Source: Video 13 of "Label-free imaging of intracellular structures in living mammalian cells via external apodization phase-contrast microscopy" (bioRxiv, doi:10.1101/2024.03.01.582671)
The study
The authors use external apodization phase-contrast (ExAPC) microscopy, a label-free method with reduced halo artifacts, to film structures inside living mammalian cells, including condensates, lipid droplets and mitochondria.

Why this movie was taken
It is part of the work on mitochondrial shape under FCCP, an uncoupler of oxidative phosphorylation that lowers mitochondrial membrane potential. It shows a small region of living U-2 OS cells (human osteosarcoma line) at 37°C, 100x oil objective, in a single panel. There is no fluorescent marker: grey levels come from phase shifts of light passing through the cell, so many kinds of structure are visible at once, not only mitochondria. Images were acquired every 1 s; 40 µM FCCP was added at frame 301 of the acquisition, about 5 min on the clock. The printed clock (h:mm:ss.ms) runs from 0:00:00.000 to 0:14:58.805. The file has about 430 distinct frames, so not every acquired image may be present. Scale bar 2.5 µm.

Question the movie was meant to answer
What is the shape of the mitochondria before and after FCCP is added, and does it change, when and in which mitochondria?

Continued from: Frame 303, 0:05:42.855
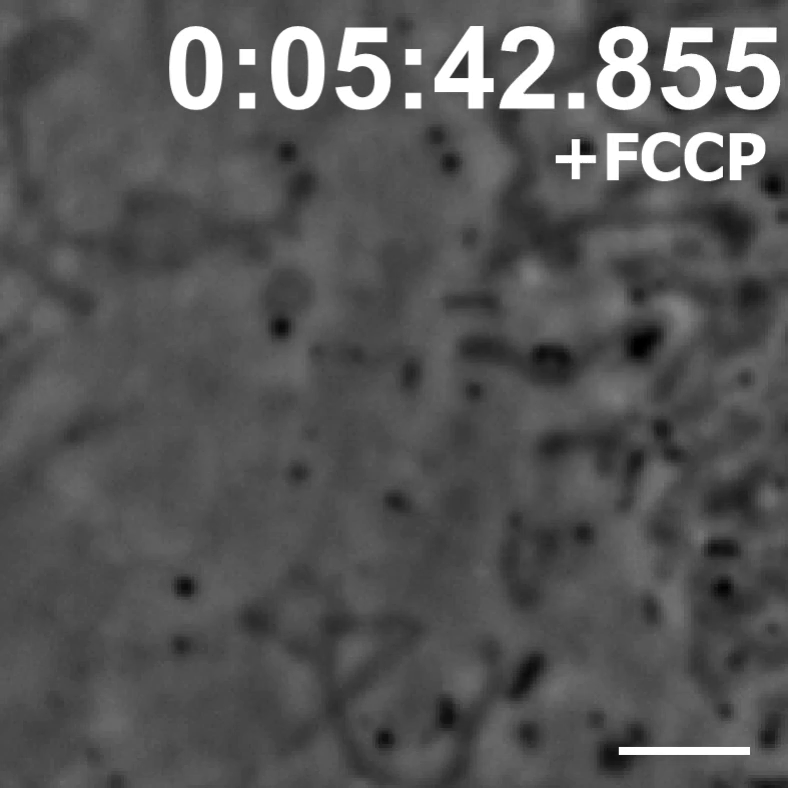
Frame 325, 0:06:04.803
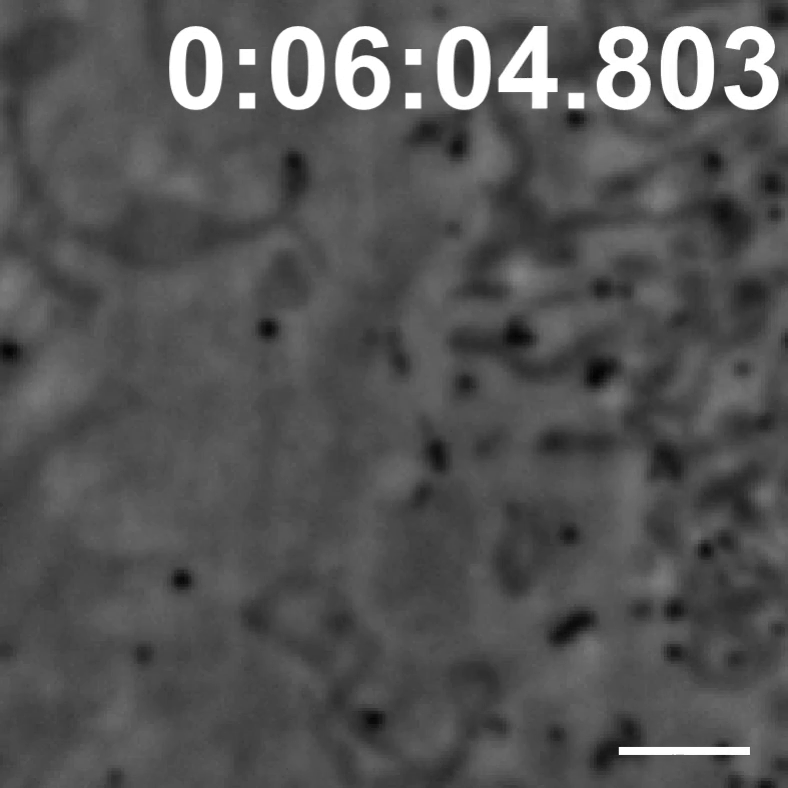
About a minute after FCCP, the mitochondria are swelling locally along tubules rather than breaking into beads. The broad body in the left-hand network draws into a spindle, a little over 2 µm long and about 1 µm wide, and thin tubules taper from both ends. That continuity supports a swollen stretch of mitochondrion over an unrelated vesicle. The neighbouring disc shows a thin thread toward the network at 5:46–5:48, so it is probably a bulb on the same mitochondrion. Loss of potential may let ions and water redistribute in the matrix, but shortening of slack arms into the bulbs could also contribute.

The lower-left tubule's triangular loop narrows to a slit between about 5:48 and 5:56, while its left-hand loop persists. The right end of the U swells from 5:48 into a bulb about 1 µm wide with a cap-like dark rim by 6:04. The small loop above it looks ring-like by about 5:52, though dense dots overlie its rim.

Near the crowded cytoplasm, dense dots shift to uncover a thin, curved, unbroken tubule, so the earlier thickening was partly overlap. The response is still uneven, and I see no clear fission in this interval.

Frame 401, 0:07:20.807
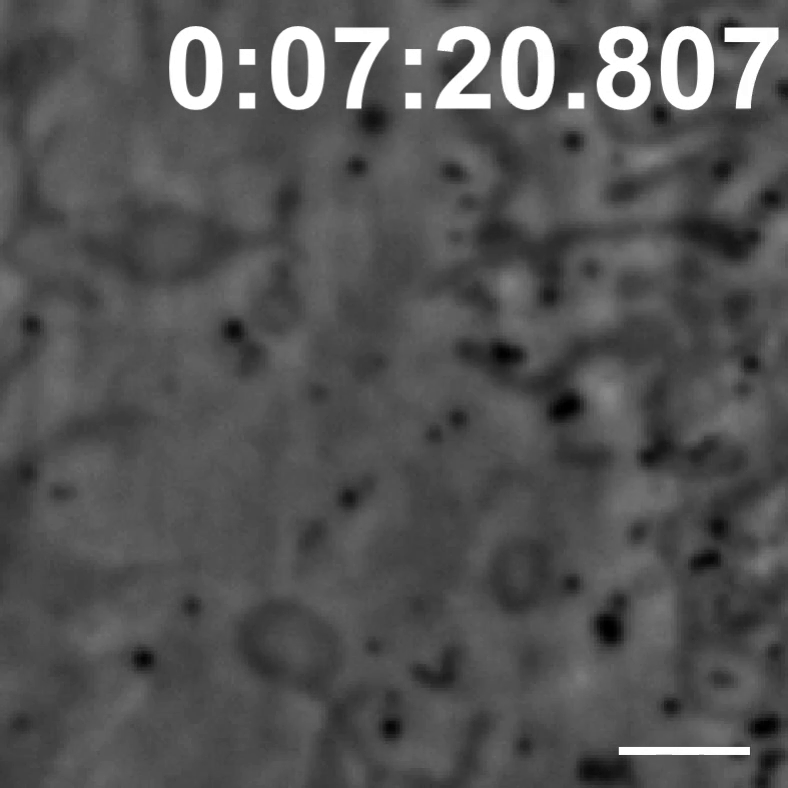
Within about two and a half minutes of FCCP, selected mitochondria round into ring-like bodies without visibly dividing in this interval. The lower-left tubule's loop becomes triangular by 6:28, rounds by about 7:00, and is a smooth ring roughly 1.8 µm across at 7:20, still on a tubular stem. The small loop beside the crowded cytoplasm opens to a V at 6:28, closes by 6:36 and stays closed, about 1.2 µm wide. Neither reopens afterwards here, unlike the baseline curls. The bulb on the U's right end, by contrast, is lost by about 6:36, leaving a plain tubule, so some early swelling reverses.

The left-hand network's spindle gains a paler centre and darker rim but keeps tapered connections, and the disc has a short neck by about 7:08. In CCCP-treated fibroblasts, ring outlines were nearly always cups or dented discs with a thin matrix, formed without fission (PMC5762872); this view cannot separate these from true holes.

The crowded cytoplasm is also involved: the inner end of a wavy tubule broadens by about 6:28 into a pale body nearly 1 µm wide. Other tubules there stay slender, so the response is selective, perhaps depending on anchoring, length or pre-existing loops.

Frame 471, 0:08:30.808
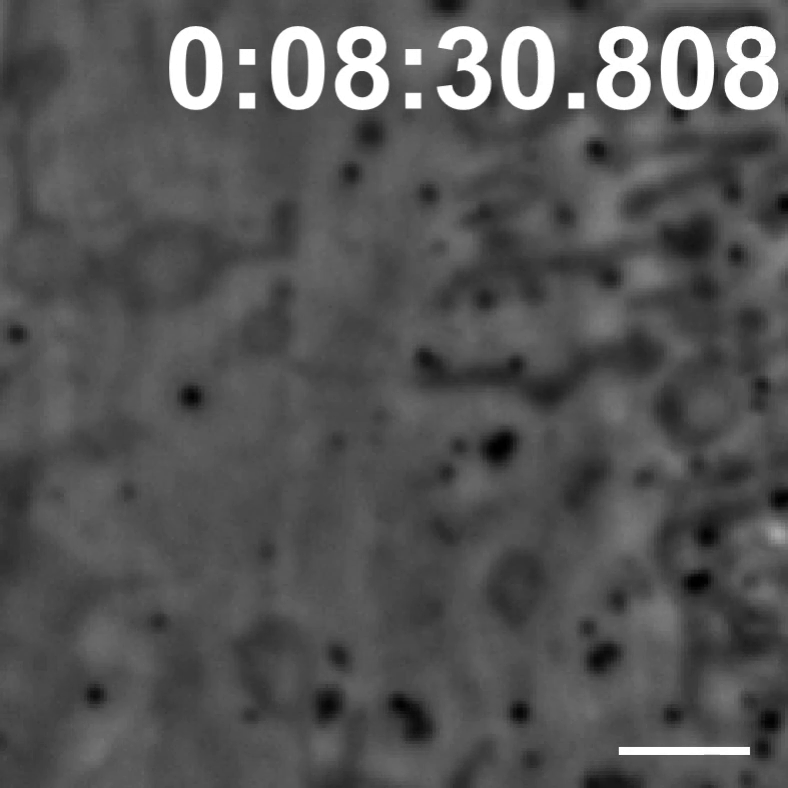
Three and a half minutes into uncoupling, rounding becomes plainer in the crowded cytoplasm, still without clear fission. A ring about 1.7 µm across is distinct there by 7:52 and persists. The inner end of the wavy tubule, broad and pale earlier, condenses into a dense bulb by 7:52, and the thick end of a long tubule above it, rod-like since about 7:08, gathers into a rounded mass by 8:08 with its thinner stretch still attached. Membrane and matrix probably collect at such ends, while neighbouring rods stay slender.

The left-hand network's spindle becomes a rounder body, with a second pale swelling beside it and a narrow arm opposite, so it now resembles beads on one continuous tubule. The nearby disc is flask-shaped, its neck pointing to that arm. This favours local swelling over division.

The lower-left ring stretches into a teardrop along its stem around 7:32–7:44, is still oval at 8:08, then looks smaller and fainter by 8:30. Tilting out of focus or matrix dilution could explain the fading. The smaller ring near the crowded region stays closed but its centre looks less clear, leaving donut versus cup or spheroid unresolved.

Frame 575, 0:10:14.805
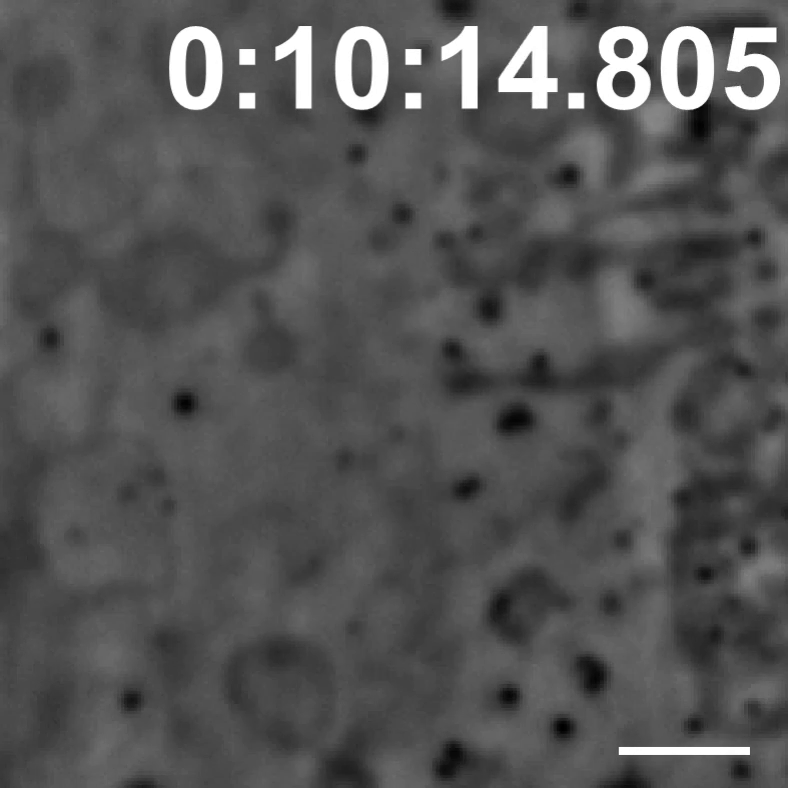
More than five minutes into uncoupling, the rings and swellings have become lasting and remodelling has slowed, while the thickened tubules beside the crowded cytoplasm still reshape. Over 20 s the pattern of the thin periphery now stays about 0.8 correlated, against 0.5–0.6 before FCCP, although dense bodies still move at roughly four-fifths of their earlier median speed. Weaker pulling as ATP falls is a likely cause, but broad bulbs also change pattern less than thin tubules.

The lower-left ring regains contrast as a stemmed teardrop by 8:48, widens and flattens by 9:56, and is round again, about 2 µm across, by 10:14. Its earlier fading was therefore probably tilt or defocus. The smaller ring and the crowded-region ring also persist.

The left-hand network's main swelling broadens to over 2 µm and fades, still tapering into its narrow arm; water entry diluting the matrix could explain both. The flask-shaped disc keeps its short neck.

The wavy tubule straightens by 9:04 as its bulb spreads into a thick, club-like half, then tapers by 10:14. The neighbouring compact end also elongates, so that rounding was not a stable end state: contents probably redistribute along continuous tubules. I see no clear fission.

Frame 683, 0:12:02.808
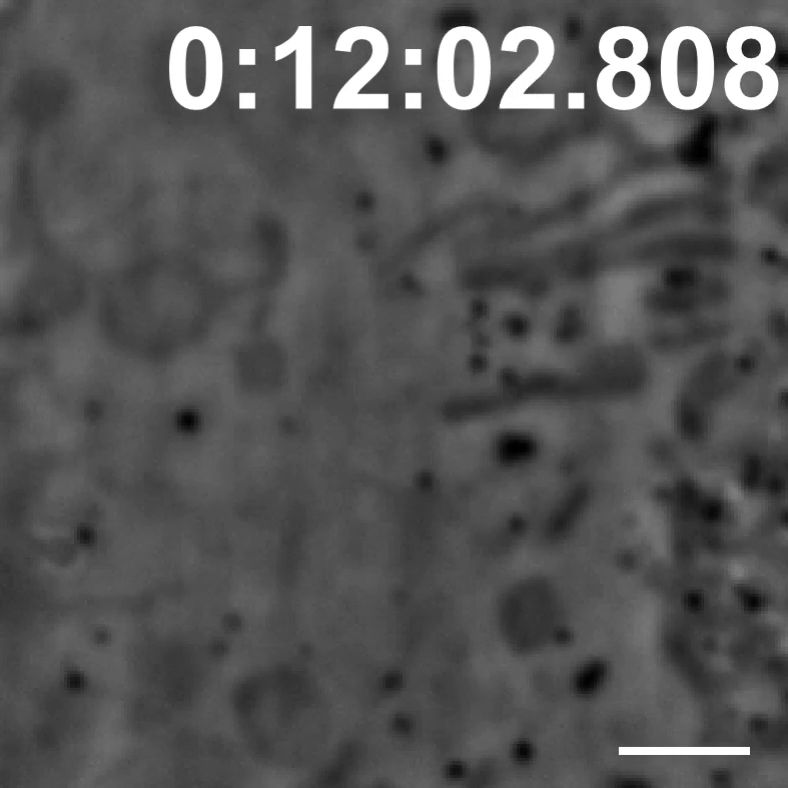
Seven minutes into uncoupling, mitochondria in the left-hand network persist as bulbs joined by thin tubules. From about 11:06 the flask-shaped disc's neck can be followed to the narrow arm of the main swelling, strengthening its mitochondrial identity. That swelling rounds, with a paler centre and darker rim, and another bulb above it now shows a stem. Local swelling without complete division fits best.

The small ring beside the crowded cytoplasm has a faint centre at 11:26, a clearer one at 11:50 and an almost evenly filled face, about 1.3 µm across, at 12:02. Such switching within seconds would fit a tilting cup or dented disc, but focus changes could do the same. The larger crowded-region ring, still ring-like at 11:08, narrows to a thick open arc by 12:02, so it too may be a tilted cup, or a curl that reopened. The lower-left ring persists, somewhat smaller and less distinct.

The club-shaped tubule's tapered end is blunt again by about 10:30 and stays thick, about 0.8 µm wide, so its contents shift back and forth; retraction could explain this. Long tubules beside it remain slender, so the response is still uneven.

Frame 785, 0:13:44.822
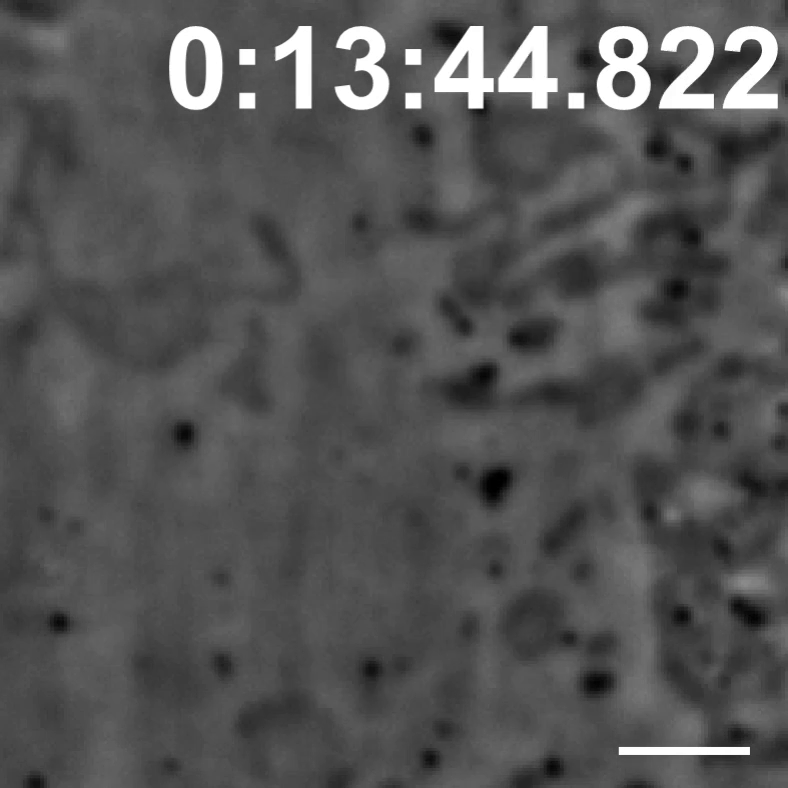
Nearly nine minutes into uncoupling, bending and rounding reach a long tubule in the crowded cytoplasm whose outer half was still rod-like at 12:02. From 12:20 that half loses its rod shape and by about 12:52 bends down in an arc. It then looks like a hook about 1.5 µm across, but the lower limb is a separate, very dense body that lies apart at 12:20 and again from 13:36. By 13:44 the tubule carries a bulb next to a paler body, so long tubules are delayed rather than spared.

The club-shaped tubule widens and pales at one end, while a narrow gap appears near the other, where dense dots collect. This could be fission, but constriction or overlap is possible.

The small body is a pale-centred ring at 12:20, a thick-sided cap by 12:40–13:10 and a pale-centred disc at 13:44, as a tilting or deforming cup would be, though dense dots press against its edge. The lower-left body keeps a thick rim on one side and a faint one opposite, another cup-like sign. The crowded-region ring looks nearly closed by 12:34.

In the left-hand network, the swellings flatten into a faint saucer with its arm still attached, and the flask becomes triangular with its link no longer traceable.

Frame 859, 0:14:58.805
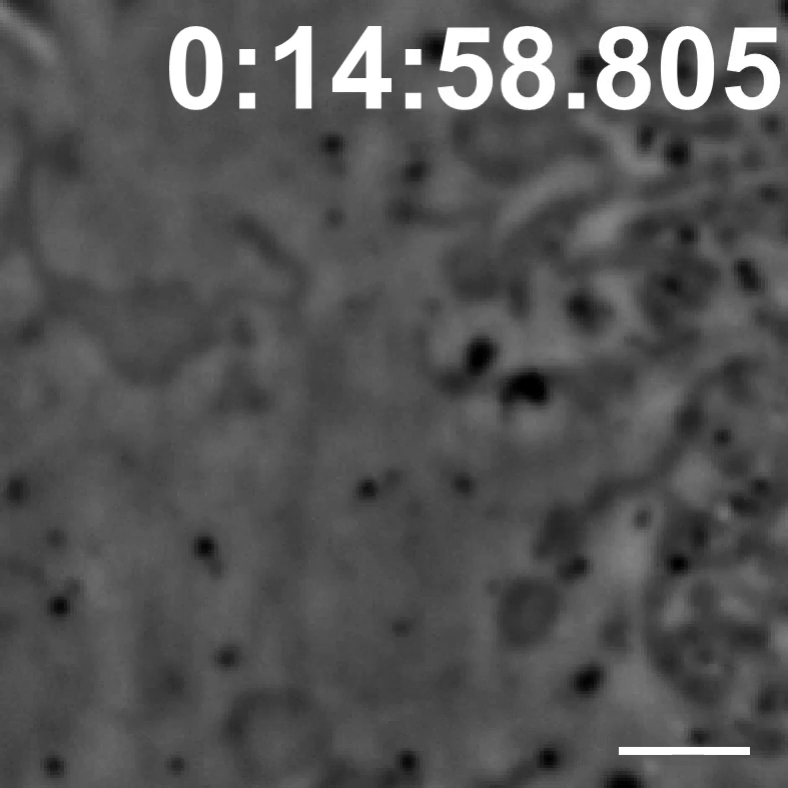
Ten minutes into uncoupling, the mitochondria still trade tubule for bulb without clear fission. Beside the crowded cytoplasm, a short thick rod broadens from about 14:32, and by 14:38 the end of a thin, wavy tubule that had lain about a micron away at 14:20 joins it. Extension of the tubule, contact between two mitochondria or simple overlap would look alike; fusion of the inner membranes seems less likely once the potential is lost.

The dense bulb noted at 13:44 elongates by 13:56, becomes two lumps by 14:08, and its strand arches over by 14:32, so rounding there was not a stable end state. The broad pale body beside it, already present at 13:44, persists to the end. The club-shaped tubule's gap is no longer distinct by 13:56, which weakens the case for fission, although very dense bodies later cover its end.

The small body looks mostly filled with a faint centre, while the lower-left one persists at about 2 µm as a thick arc open on one side, favouring cups. The left-hand network's faint swelling keeps its tapered arms. Overall, FCCP probably drives local, uneven swelling and curling over minutes, with contents redistributing along largely continuous tubules; whether the crowded tubules divided remains unresolved.

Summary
U-2 OS mitochondria are tubules whose proton gradient powers ATP synthesis and supports inner-membrane fusion, while motors pull them along microtubules. FCCP collapses that gradient. From 0:00 to 5:00, before uncoupling, the peripheral mitochondria stayed thin but rearranged within seconds: arms grew and were absorbed, tips touched and parted, and hooks and small rings formed and reopened. Between 3:36 and 3:48 one tubule advanced 4–5 µm, a speed that fits motor pulling.

By 5:42, about 40 s after FCCP, a network junction had become a broad, pale body, a short rod had become a disc, and the lower-right tubule appeared as two parts. Between 6:28 and 7:20 two looped tubules settled as closed ring-like forms. A tubule end in the crowded cytoplasm was broad by about 6:28, a ring stood out there by 7:52, and a long tubule bent from 12:20. Remodelling of the thin periphery slowed, while dense bodies, probably droplets or endolysosomes, kept moving only slightly slower. Some bulbs elongated again, so contents probably move along continuous tubules. At 14:58 two rounded bodies and the tapered swelling remained.

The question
The movie answers partly. Before FCCP, mitochondria were slender, sometimes branched tubules (0:00, 2:38, 5:00), and single curls were reversible. Afterwards a subset became rings, spheroids or bulbs on thin connections (8:30, 14:58). The first change lies between 5:00 and 5:42, an interval with no frames. The peripheral junction and short rod changed first, the looped tubules closed lastingly between 6:36 and 7:20, and crowded-region tubules followed from about 6:28 to 13:44, unevenly; one early bulb reversed by 6:36. The one good candidate for fission, in the lower-right tubule, falls in the unfilmed gap; I saw no clear fission later, but crowding and focus drift could hide it. Ring, cup and swollen matrix are not fully separable. In CCCP-treated fibroblasts similar shapes arise within minutes without fission, mostly as cups or dented discs (PMC5762872), which fits. The study's Hep3B recording, treated the same way, also shows many rounded mitochondria. Without a vehicle control or potential dye, attributing the change to FCCP rests on timing.

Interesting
1. The earliest swellings took the place of a branch point, which lost a branch, and of a short rod, as if nearby tubule were drawn into each bulb. The swelling is fairly certain; the uptake is inferred across a gap, and a preference for junctions rests on one example. Matrix-GFP with an outer-membrane marker, filmed through drug addition and scored across many junctions and ends, would test it.

2. A tubule segment seemed to pass from the left-hand network to a neighbouring mitochondrion between 4:02 and 4:08, before FCCP. This could be fusion followed by fission, exchanging contents, but breakage with simple overlap is possible, and focus was briefly lost near 4:04. Confidence is low. Photoactivated matrix GFP would show mixing, and mitofusin or DRP1 loss should reduce a true exchange.

3. The small closed body lies where the lower-right tubule's head, narrow-necked at 5:00, had been, so it may have split off in the unfilmed gap. Later it alternated among pale-centred, cap-like and filled views (11:50, 12:02, 12:20, 13:10), as a tilting cup would. Confidence is low for the split and moderate for the cup, since another mitochondrion, deformation or defocus could mimic these. Gap-free filming with DRP1 loss would test the split, and fast three-dimensional imaging or correlative electron tomography would separate cup from donut.

